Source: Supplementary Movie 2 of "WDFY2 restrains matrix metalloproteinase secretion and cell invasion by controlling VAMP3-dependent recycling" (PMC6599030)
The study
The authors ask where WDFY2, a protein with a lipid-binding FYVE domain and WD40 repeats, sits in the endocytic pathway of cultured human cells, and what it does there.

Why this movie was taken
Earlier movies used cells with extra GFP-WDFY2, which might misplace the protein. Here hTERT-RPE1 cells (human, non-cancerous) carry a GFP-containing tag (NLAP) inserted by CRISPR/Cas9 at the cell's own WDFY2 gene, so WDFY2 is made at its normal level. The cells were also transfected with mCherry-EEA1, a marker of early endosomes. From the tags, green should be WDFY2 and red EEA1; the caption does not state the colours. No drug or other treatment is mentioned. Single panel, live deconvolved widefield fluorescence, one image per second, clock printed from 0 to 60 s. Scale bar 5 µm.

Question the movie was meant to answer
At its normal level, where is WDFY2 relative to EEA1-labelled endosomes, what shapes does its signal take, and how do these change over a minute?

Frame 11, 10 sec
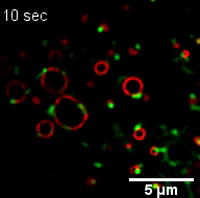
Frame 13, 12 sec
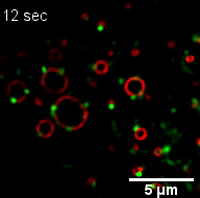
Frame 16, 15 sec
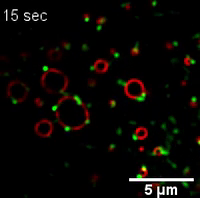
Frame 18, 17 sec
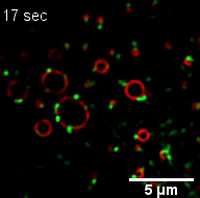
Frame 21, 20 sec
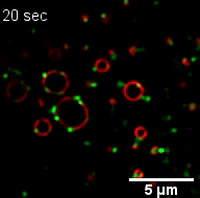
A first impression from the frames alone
One dominant WDFY2 site circles an endosome in about 40 s, then moves back. Seen: the main site goes from the upper flank through the side, base and opposite side to the top and back near its start by about 51 s, then travels part of the way back by 58-60 s, while the ring stays broadly in place. It is weak or split near 24-28 s and 34 s, so identity is not certain throughout. Inference: either a tubule base slides in fluid membrane or the organelle rolls under motor or actin force. Reversal fits opposing forces better than steady drift. Independent sites switching on in sequence is a third possibility.

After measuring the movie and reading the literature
A WDFY2 patch wanders around its endosome
On one of four ring endosomes measured in this movie the brightest WDFY2 patch appears to circle the rim in under a minute, but the early part is a relay between several patches, and only the later part looks like one patch moving about 155 degrees and then partly back.

WDFY2 marks tubules, and the bases of tubules, on early endosomes. The first reader saw one dominant WDFY2 site go around a small EEA1 ring in about 40 s and then part-way back.

Counts against a general claim come first. Of four rings measured in this movie, only this one shows a continuous run of 100° or more; the others reach 30-35° net. It carries two or more separate sites in 25 of 61 frames, and its literal brightest peak jumps over 45° ten times.

I fitted the ring and measured each green peak. A hand-linked main peak turns +419° from frame 10 to 55, then -102°; it had also moved -51° before frame 10. It is not one site throughout. Two spots coexist in frame 14; the signal splits in frames 20-23; a base site stays near 292°, and base and right-hand sites are both present in frames 31 and 35 with no peak between them. This half is a relay. From frame 36 a compact spot moves 156° in 19 s, steps back 65° in one second and continues back. Even here a second site is nearly as bright in frame 42.

The vesicle is not still: about 30% of forward and 43% of backward relative travel comes from the ring moving under the spot. A fainter base site stays roughly in place while the main one moves about 95°, which argues against rigid rolling; the red rim texture could not settle it.

Evidence on directionality is mixed. Window-corrected tests give p=0.017 for the whole path and 0.004 within frames 36-61. But the whole-movie MSD exponent, 1.20, lies inside the random-walk range, and the range in frames 36-61 has p=0.15. The reversal does not single out opposing forces.

Similar wandering appears on one endosome in each of three of five other movies. The best is Movie 3, where a coronin-marked site covers 285° and reverses, although the WDFY2 peak there jumps six times. The drug movie could have tested actin, but tracking failed, so the cause is untested.

The parts of the paper I read describe long-lived, actin-associated tubules but no angular motion; its close-up of this movie is a different ring for 12 s. Fluctuating, coalescing WASH domains and stepwise endosome rotation are already published. I conclude this is one further example of mobile endosomal subdomains, with a single-site circuit not established.

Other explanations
1. Sequential switching of separate sites throughout (0.16). For: two or more sites in 25 of 61 frames, 10 jumps, near-equal second site at f42. Against: small steps in f43-55; coronin site in Movie 3.

2. Whole-organelle rolling or rotation (0.14). For: endosome rotation is established. Against: the fainter base site does not co-rotate. Undecided: red rim correlation 0.14 lab-fixed against 0.08 co-rotating; texture shift 0/5/15° at lags 1/3/5 s while green moved 6/29/51°.

3. Directed drive, with opposing forces causing the reversal (0.10). For: window-corrected p=0.017 and, in f36-61, 0.004; exponent 1.77 in f36-55. Against: whole-movie exponent 1.20 inside the null; f36-61 range p=0.15; the reversal is mostly one step, and 4.7 of 10.9 px is ring motion. A random walk also reverses. No force was measured.

4. Free vesicles passing the ring. The main spot stays about 5-8 px from the ring centre for 26 frames while the ring moves, so unlikely late on; possible for single spots in f20-27.

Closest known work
Nearest, opened by passages: PMC3380866, WASH domains on endosomes. The authors track a bleached domain because its position fluctuates, and domains coalesce when actin is removed. Same: mobile actin-linked domains on endosomes. Differs: WASH, no angle-time path. Left as new: an angle-time example for WDFY2 on one endosome.

PMC11304332 (opened): endosomes rotate in discontinuous steps, attributed to motor exchange. Differs: whole organelle, no membrane subdomain.

PMC8325962 (opened): same laboratory; JIP4 on "highly dynamic membrane deformations" marked with the WDFY2 FYVE probe. Differs: no angular path in the passages read.

PMC3098849 (opened): actin motile force separates endosome domains. Differs: drug-enlarged endosomes.

PMC10662051 (abstract only): vesicles with opposing motors reverse without regulators.

Searches found no paper on a WDFY2 site circling an endosome.

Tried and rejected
Red rim texture as a rotation mark: loses correlation within about 5 s, inconclusive. Movie 4 before and after Latrunculin: tracking failed at blank frames, no result claimed. First tracking of Movie 1 slid off the endosome; redone from hand-set centres. Rotation of the whole field: other rings drift both ways (C and late B counter-clockwise, D clockwise early), so not the cause. Generality within the movie: 1 of 4 rings.

